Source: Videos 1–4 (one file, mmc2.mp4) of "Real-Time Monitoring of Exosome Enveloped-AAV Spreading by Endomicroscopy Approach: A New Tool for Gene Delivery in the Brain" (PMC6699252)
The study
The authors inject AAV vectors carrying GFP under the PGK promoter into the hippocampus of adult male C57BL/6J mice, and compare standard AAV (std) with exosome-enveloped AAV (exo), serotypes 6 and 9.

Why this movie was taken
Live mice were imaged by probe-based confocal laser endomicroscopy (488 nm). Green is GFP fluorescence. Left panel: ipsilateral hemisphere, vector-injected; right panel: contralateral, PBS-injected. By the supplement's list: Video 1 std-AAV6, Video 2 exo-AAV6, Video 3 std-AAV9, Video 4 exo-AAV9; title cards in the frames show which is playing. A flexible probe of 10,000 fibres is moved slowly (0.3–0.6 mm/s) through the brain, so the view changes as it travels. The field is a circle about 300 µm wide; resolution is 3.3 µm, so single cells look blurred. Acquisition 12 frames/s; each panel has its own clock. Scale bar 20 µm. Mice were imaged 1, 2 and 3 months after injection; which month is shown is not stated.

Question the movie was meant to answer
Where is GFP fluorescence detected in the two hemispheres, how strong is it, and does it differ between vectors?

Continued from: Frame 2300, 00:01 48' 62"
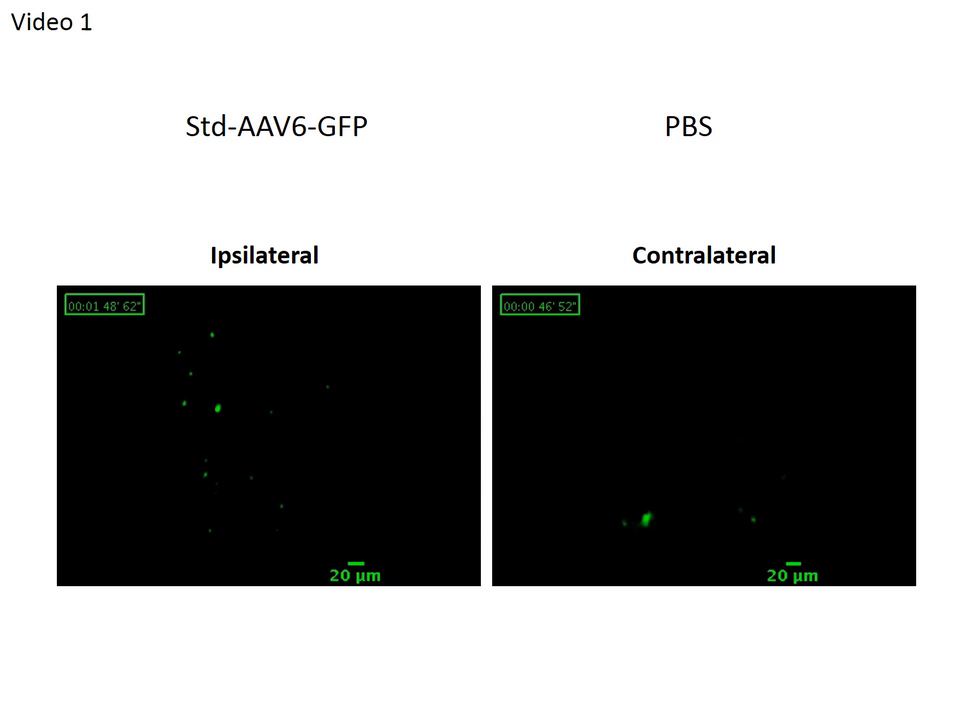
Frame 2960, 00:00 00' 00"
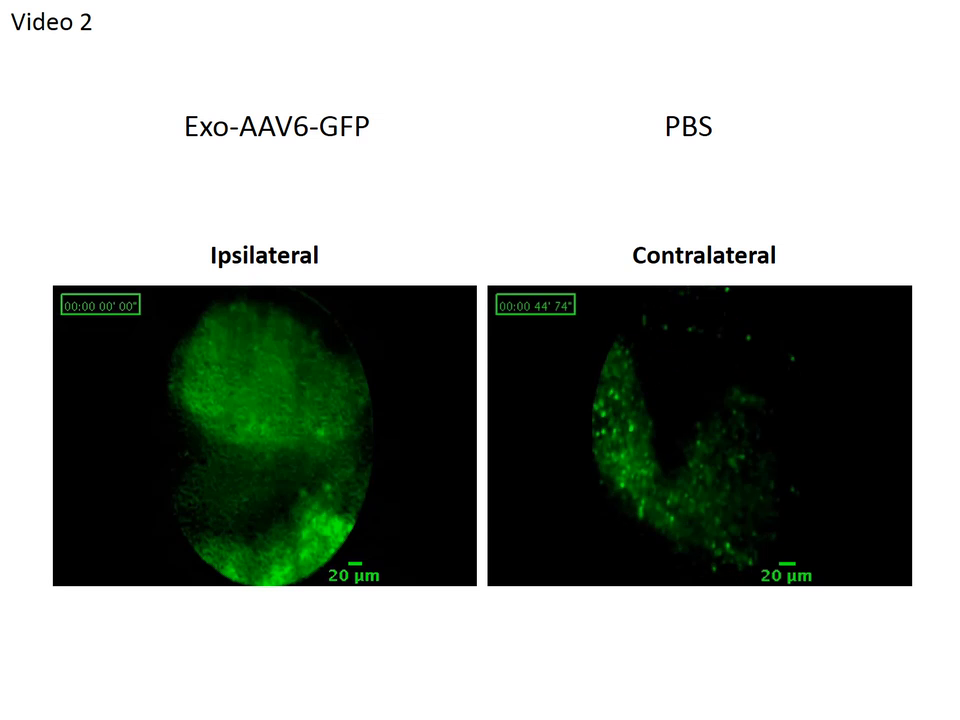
The system is now a different preparation, exo-AAV6, and its PBS-injected hemisphere carries far more widespread fluorescence than the few spots recorded with std-AAV6. Between 7.6 and 44.7 s the contralateral probe meets several granular territories: dense at 7.6 s, sparse by 22.2 s, filling much of the field at 29.5 s, then split into patches and a crescent. These rearrangements probably reflect probe travel and changing contact rather than cells altering their GFP.

The roughly 5–10 µm grains sit in a faint haze, suggesting GFP-filled small or partly sampled somata among fine processes. Commissural neurons could carry vector or GFP across the midline, or enveloped vector might spread through fluid; autofluorescence remains possible. The std-AAV6 probe sampled little PBS tissue, and month and gain may differ, so an exosome effect is not yet established.

The injected side, held at its first image, shows broad, mostly unsaturated signal and a brighter area at the field edge, fitting extensive transduction.

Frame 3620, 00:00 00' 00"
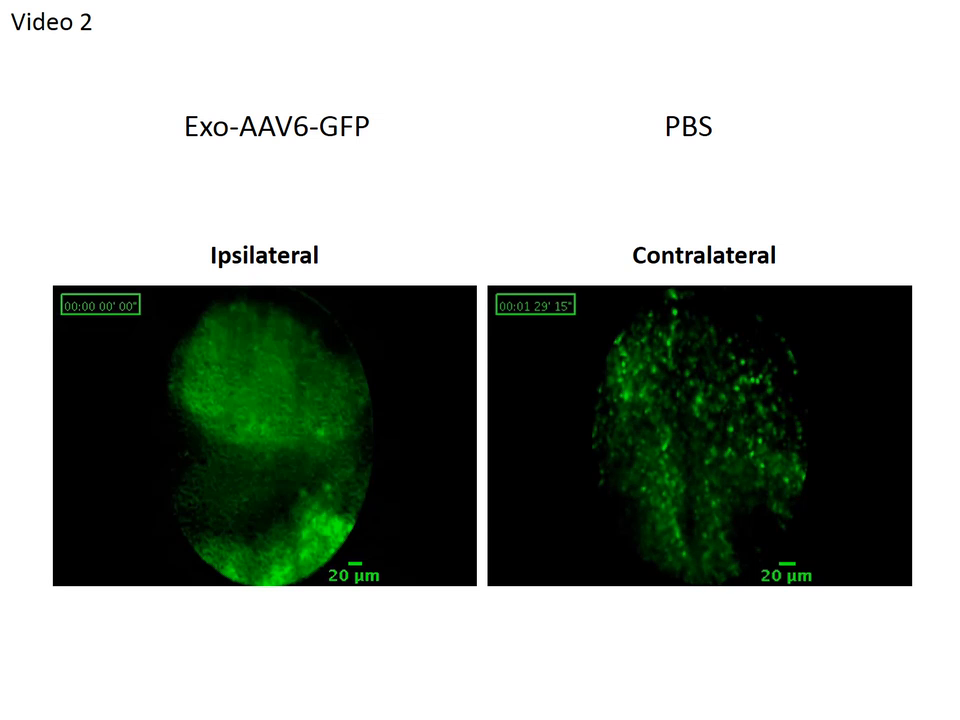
The PBS-injected hemisphere of the exo-AAV6 animal keeps presenting fluorescent structures in much of what the probe meets, but without the broad, merged signal of the injected side. A sparse ring of spots at 52.0 s gives way to dense, separate spots across nearly the whole field. From about 56 to 65 s many of these stay in place while the lit area falls by half, so the probe lingers on one set of cells or granules and loses signal through contact, depth or bleaching. A small patch and then a peripheral arc follow, before a hazier, grain-rich field that is held from 1 min 24 s to 1 min 29 s. The nearly empty views between rule out most spots being fixed to the probe.

Retrogradely reached commissural somata could give the spots, and GFP in fine processes the haze. Against this, one mouse study found no transport of unenveloped AAV6 or AAV9 away from hippocampal injections [PMC3785459]. The evenly scattered spots, roughly 5–10 µm, also show no clear lamina, so lipofuscin-like autofluorescence remains a serious alternative.

At the stated speed, 44 s would cover 13–27 mm, more than the brain's depth, so my "several territories" may include repeat visits. The injected-side panel remains held.

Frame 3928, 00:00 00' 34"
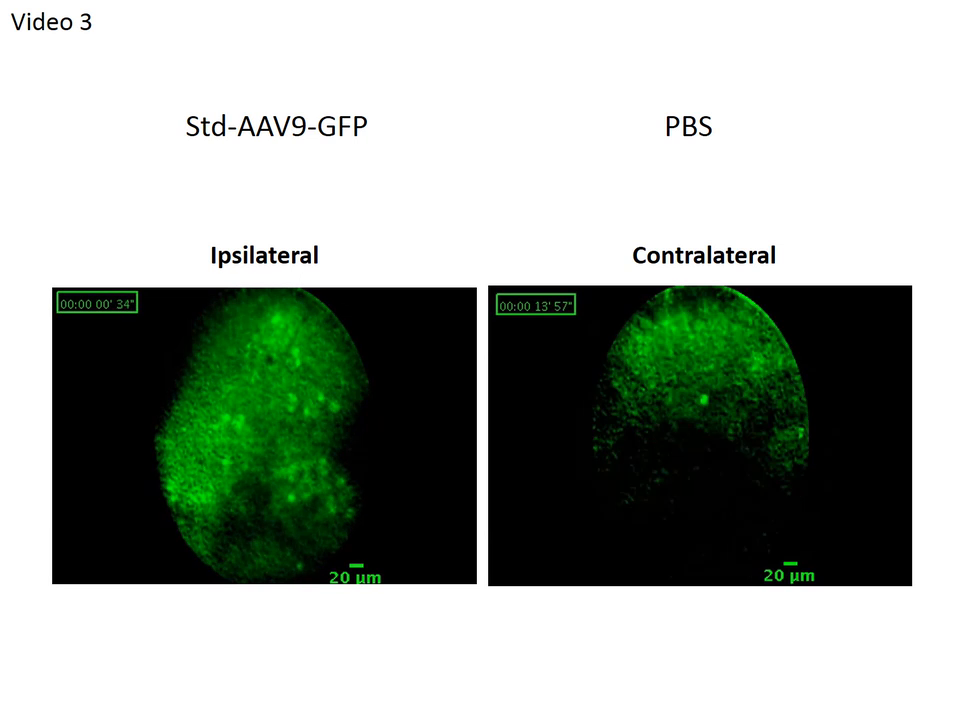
Exo-AAV6-transduced tissue occupies much of the injected-side field throughout nearly 20 s, with no empty gaps, unlike the interrupted std-AAV6 run. The bright territories rearrange until about 12.5 s, probably through probe travel and changing contact. By about 14 s discrete spots, typically 9 µm and up to 15 µm, stand out from a haze, and many hold their places to 19.7 s, so the probe has nearly stopped. Their size fits GFP-filled somata among fine processes, better than the smaller contralateral spots do.

The title then changes to std-AAV9 and the injected-side clock restarts, yet the new image matches the last exo-AAV6 view almost spot for spot. Two animals would not share a cell pattern, so this is the same tissue, through a continued recording or mislabelled clip; it cannot serve as independent evidence for std-AAV9.

The new PBS panel, at 13.6 s, shows a hazy band with one roughly 10 µm bright spot, possibly a soma among GFP-filled processes, or autofluorescence. The band's fine grain repeats the grain of the exo-AAV6 injected-side images, so it is the probe's own fibre pattern and not axons.

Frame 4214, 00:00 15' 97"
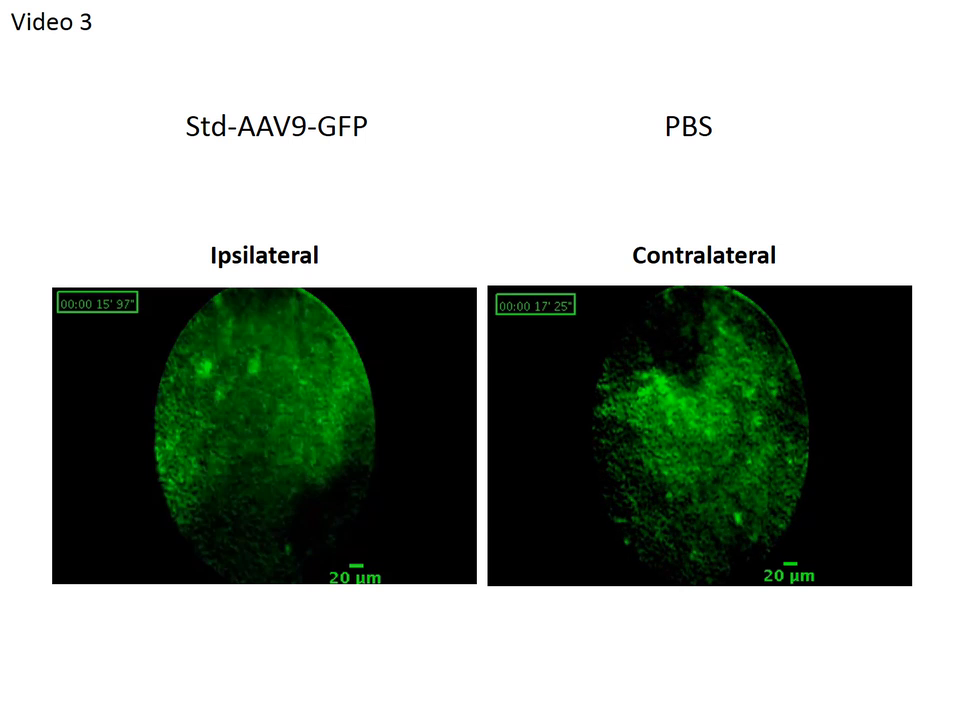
GFP-rich tissue stays in view through the injected-side run labelled std-AAV9, but its extent and texture vary strongly. The somata-sized spots and haze last until 3.9 s with only modest shifts, while dimmer tissue briefly replaces the lower part, so the probe lingers there. This fits a recording continued from the exo-AAV6 clip, leaving the vector identity of the later views uncertain too. By 7.0 s the signal has split into separate territories, and at 10.1 s one dense region dominates. At 13.7 s a dark core more than 100 µm across lies between bright margins; it could be untransduced tissue, a fluid space or lost contact. By 16.0 s broad haze holds a few 10–15 µm spots, probably somata among unresolved GFP-filled processes.

On the PBS side, the hazy band and its bright spot slide about 40 µm together up to 16 s, and by 17.3 s signal fills most of the field. This is one continuous territory coming into view, not a second one. Its fine grain stays fixed while the tissue moves, so it belongs to the probe; the haze beneath could be GFP in commissural processes or autofluorescence.

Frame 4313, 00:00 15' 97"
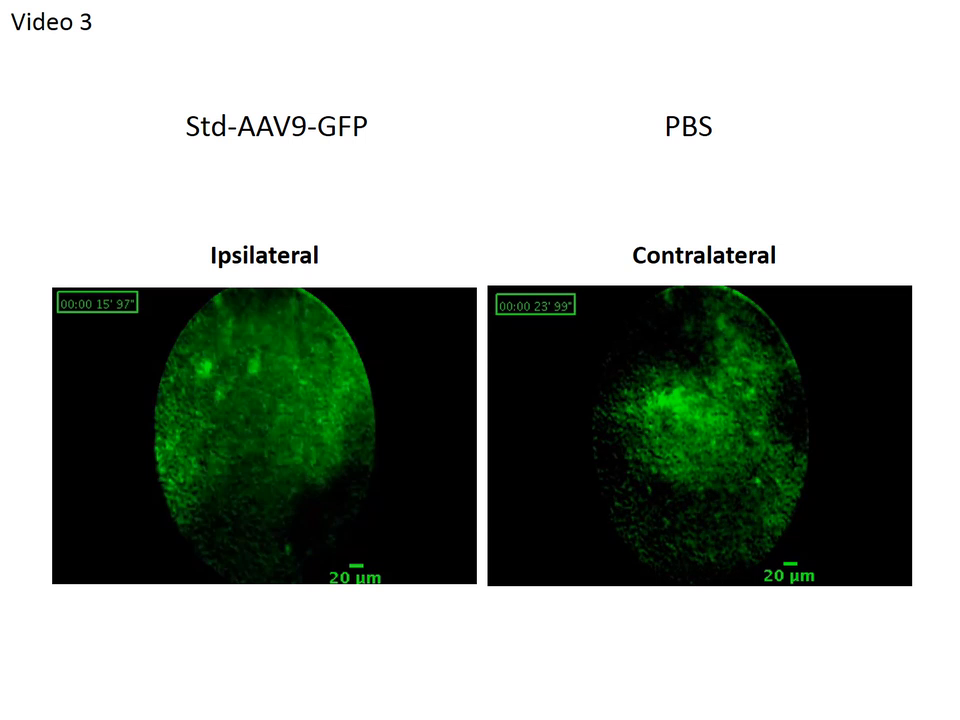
The PBS-injected hemisphere of the std-AAV9 clip keeps one fluorescent territory under the probe for almost 7 s, so the tissue is probably shifting against a nearly halted probe. At the stated speed the probe would have covered 2–4 mm. Instead, the band jumps back by about 20 µm at 19.7 s and returns by 20.3 s, and a bright spot beside it, probably the same one each time, swings out and back by some 80–110 µm. Tissue that slides further in one place than another is being sheared or stretched, as breathing or probe pressure could do, and cells could not change their GFP this fast. By 24.0 s the signal has contracted to a patch about 150 µm across plus a dimmer flank, probably through altered depth or contact.

A second, roughly 10 µm spot brightens by 22.8 s and is gone by 24.0 s; it could be a soma crossing the optical plane or debris. Diffuse GFP in commissural axons could give the haze, but axons are not resolved, since the fine grain is the probe's own pattern, and autofluorescence remains possible. The injected-side panel is held.

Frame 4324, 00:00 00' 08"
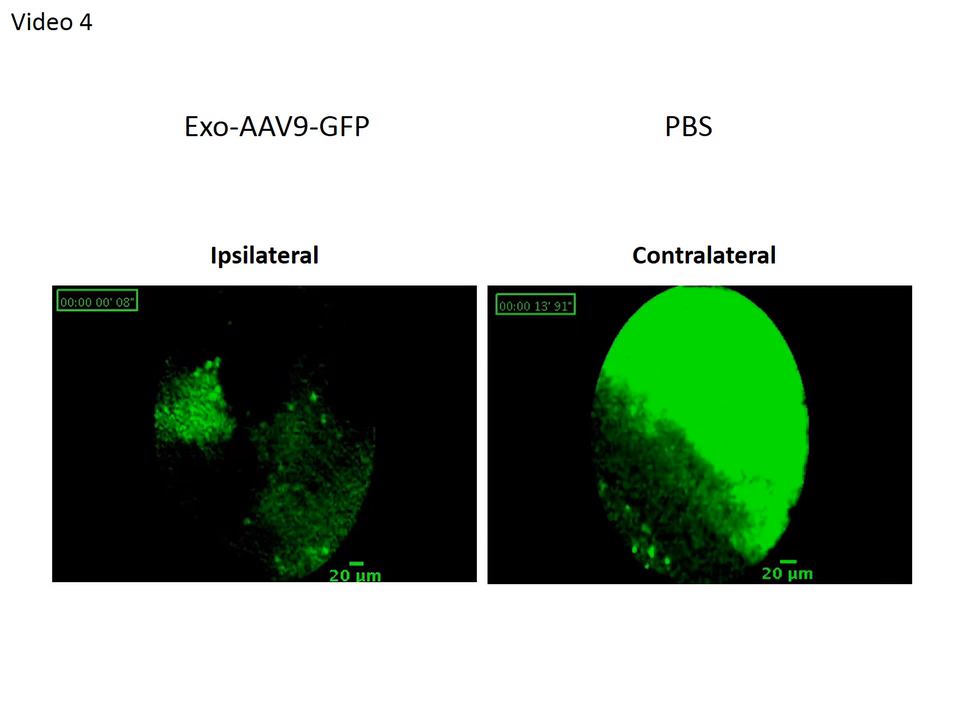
The system is now the exo-AAV9 preparation, and its PBS-injected hemisphere holds the strongest displayed contralateral fluorescence seen so far. By 13.9 s on that side, a saturated territory fills more than half the probe field and falls off within tens of micrometres to dim, grainy tissue. Because display gain is unknown, saturation alone cannot separate GFP from autofluorescence or bright fluid at the probe tip. If it is GFP, CA3 pyramidal cells and hilar mossy cells, which project to the opposite hippocampus [PMC6716454], could have carried vector or protein across. AAV9 moves back along axons from the parabrachial area [PMC8912232], but one study found no transport of it from hippocampal injections [PMC3785459]. The edge may follow a lamina, but uneven contact could shape it, and saturation hides cells. A few 5–10 µm spots in the dim part could be small or partly sampled somata.

On the injected side, only the opening view at 0.08 s is available: a granular patch about 100 µm across and a broader, dimmer area, which does not match the preceding std-AAV9 view. It is dimmer than the PBS side, so probe position or gain must be considered before crediting the exosome envelope.

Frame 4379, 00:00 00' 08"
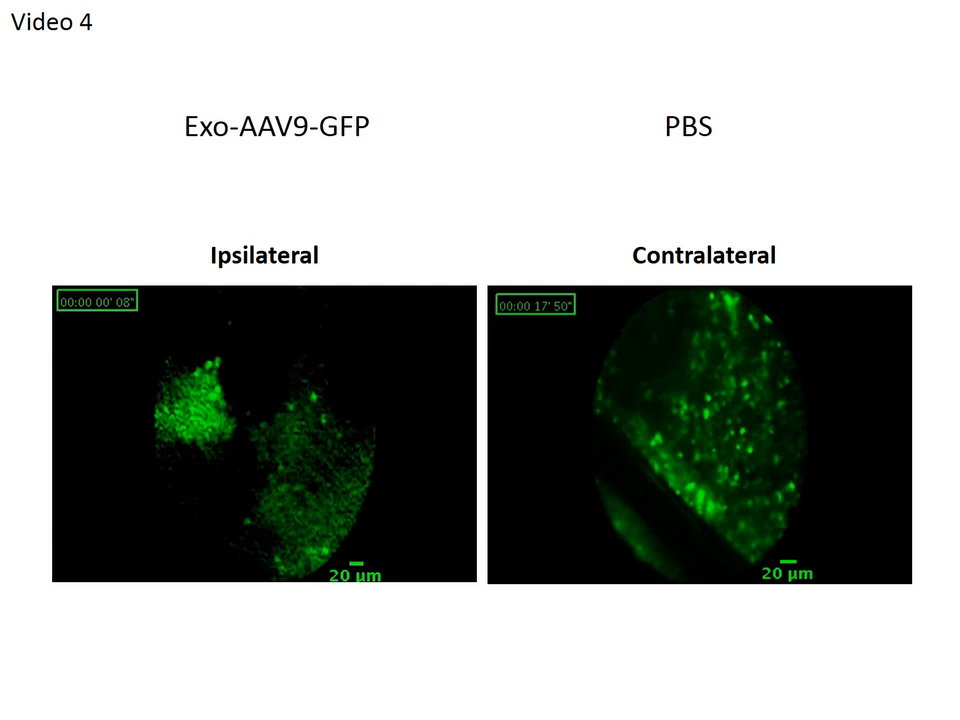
The contralateral hemisphere of the exo-AAV9 animal loses its merged fluorescence and resolves into many separate spots, so much of the earlier intensity was not a fixed property of the cells. The saturated territory breaks into streaky, mottled signal by 15.7 s, partly rebrightens at 16.9 s, then gives way within 0.6 s to scattered spots over faint haze. GFP cannot rise and fall this fast; altered depth, contact or display gain, or bright fluid or tissue moving off the probe, is more likely.

The spots, roughly 5–10 µm, fit small or partly sampled GFP-filled somata, with haze from fine processes, but lipofuscin-like granules look similar.

A straight boundary stays almost fixed from 14.5 to 17.5 s while the signal beside it changes, suggesting a contact edge or tissue cleft rather than a lamina. A second strip lies beyond a dark gap of about 50 µm. The injected-side panel is held.

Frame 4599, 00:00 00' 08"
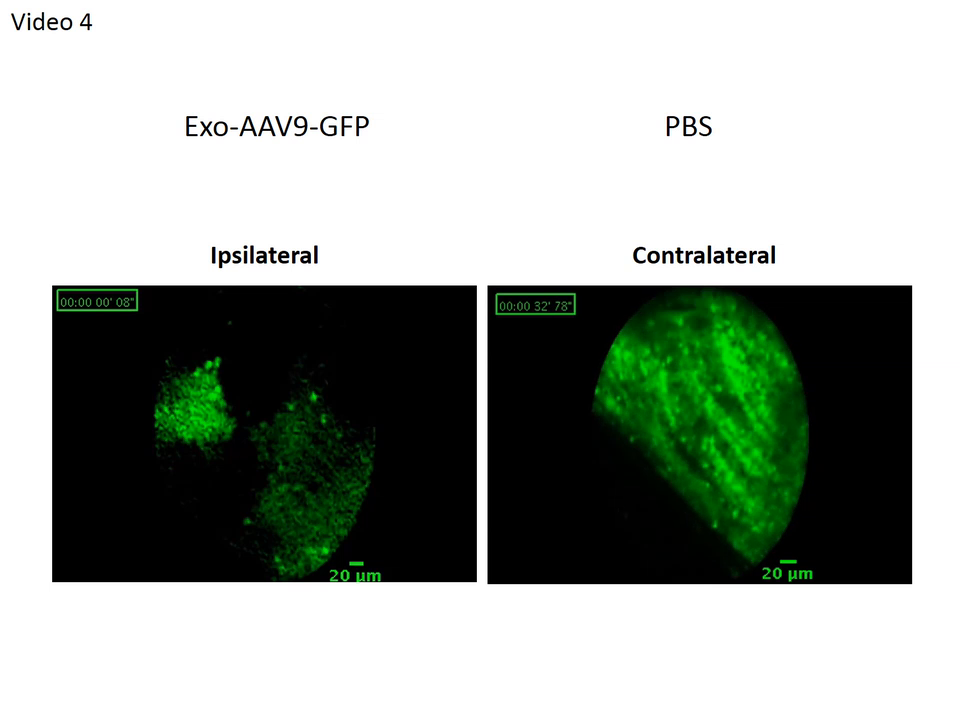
The contralateral hemisphere of the exo-AAV9 animal regains broad, merged fluorescence, now extending from the straight boundary to the opposite field edge. Signal builds from spots into a band by 20.6 s and near-saturated parallel streaks by 25.4 s, and turns granular from 27.9 to 30.3 s. At 31.5–32.1 s the part far from the boundary goes dark while streaks persist nearer to it, and by 32.8 s streaks fill the field again, so contact or depth is again switching signal on and off. The streaks, roughly 10–20 µm wide and often over 100 µm long, could be bundles of GFP-filled commissural axons or aligned dendrites, with the grains as somata or processes in other tissue. Smearing of moving tissue could also draw grains into streaks. Such continuous signal is harder to explain by scattered lipofuscin alone, but unknown gain and diffuse autofluorescence keep GFP unproven.

The boundary stays almost fixed for 15 s while the tissue beside it changes, so my tissue-cleft reading now looks unlikely; a contact edge or obstruction travelling with the probe fits better. The strip beyond it fades by 23.1 s, with a faint return near 29 s. The injected-side panel is held, so the hemispheres still cannot be compared fairly.

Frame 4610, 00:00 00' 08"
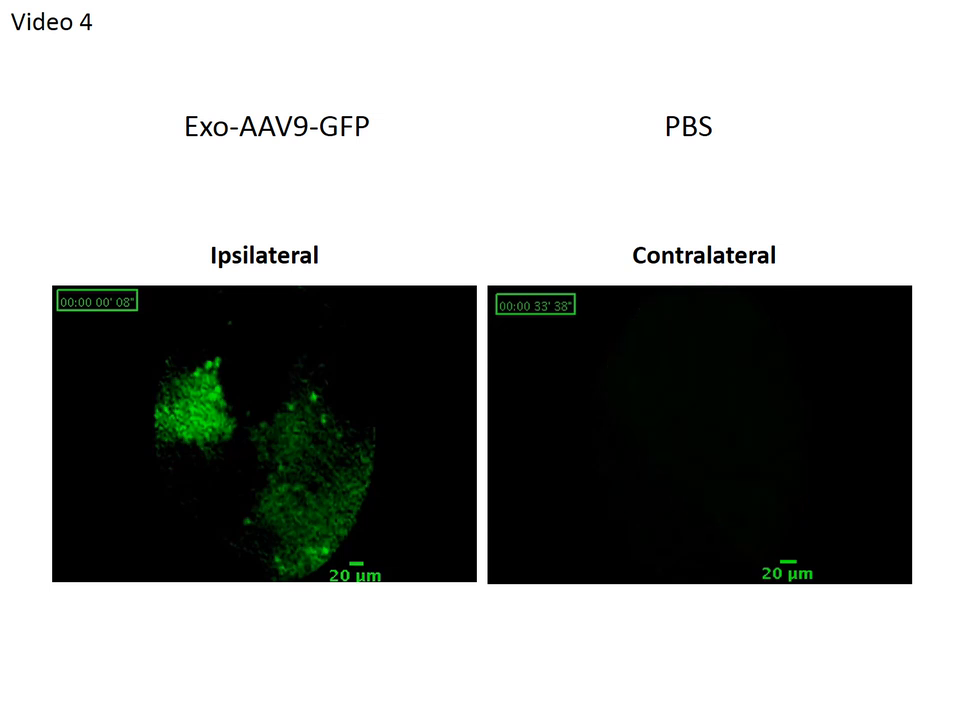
The contralateral tissue of the exo-AAV9 animal almost certainly still holds its fluorophores, but the probe no longer records them. Within 0.6 s the near-saturated streaks and grains give way to an almost uniformly dark field, with only the faintest trace of the probe's circle. GFP typically lasts for hours to days in cells, so neither its breakdown nor promoter shut-off could act this fast, and bleaching would hardly erase every structure at once.

That faint, even glow still fills the circle and stops at its edge, so the laser and detector were probably still working, and out-of-focus tissue or fluid probably supplied the light. At the stated speed the probe could move about 180–360 µm, enough to leave this field, but even sparse tissue earlier showed spots or haze. Lost contact or a gap in front of the probe therefore fits better than entry into GFP-free tissue or the laser being switched off. The loss also shows that the streaks were not material stuck to the probe. The injected-side panel remains held.

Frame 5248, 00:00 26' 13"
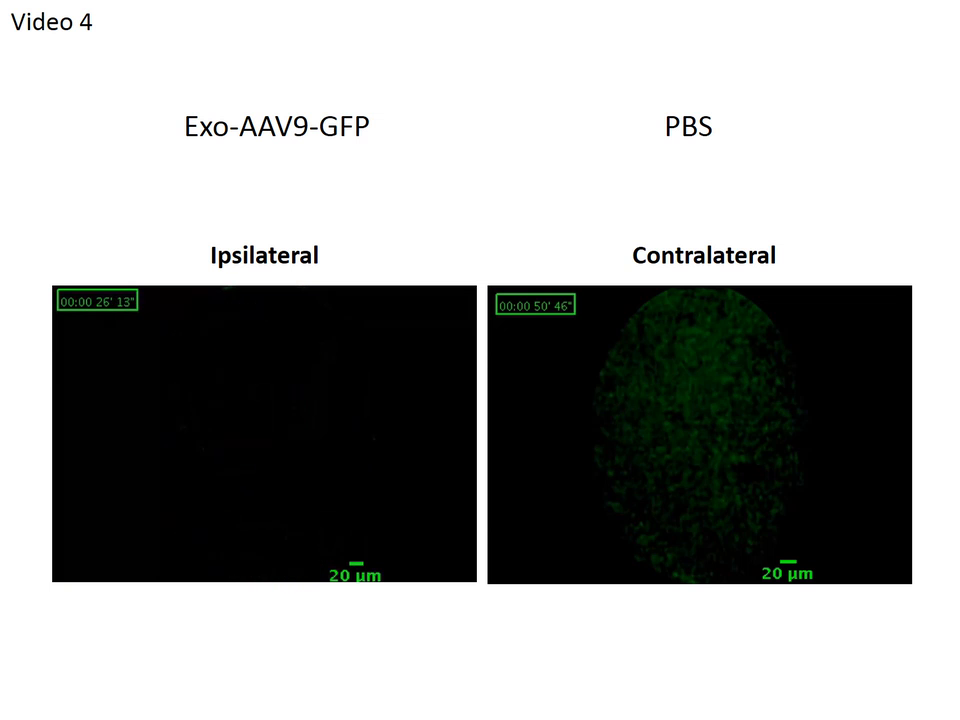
In the exo-AAV9 animal, the injected hemisphere holds dense groups of strongly GFP-filled cells, resolved better here than in most earlier views. At 4.8 s, rounded spots of roughly 10 µm, up to 15 µm, probably somata, lie over a haze of fine processes. By 11.5 s similar spots pack into a tapering band up to about 300 µm long. Signal is lost completely from 14.5 to 17 s and is back within 0.6 s at about 17.6 s, as a crescent that spreads into a field crowded with such cells from 19.4 to 25.5 s. By 26.1 s nothing is recorded again, most simply through lost contact. Band and crescent could include pyramidal or granule cell layers, but their outer edges run along the rim of the probe field, so their shape may only mark where tissue touches.

Contralateral signal returns as a small cluster of spots at 34.0 s, 0.6 s after the blackout, fades until 35 s, then forms strips beside the old boundary and scattered spots and clusters until about 48.6 s. My lost-contact reading therefore holds. The dim, even grain filling that field at 50.5 s keeps one fixed pattern and lacks distinct somata, so it is probably amplified background seen through the probe's fibres. Somata-like transduction is clearer on the injected side; unknown gain, month and probe path prevent ranking the vectors.

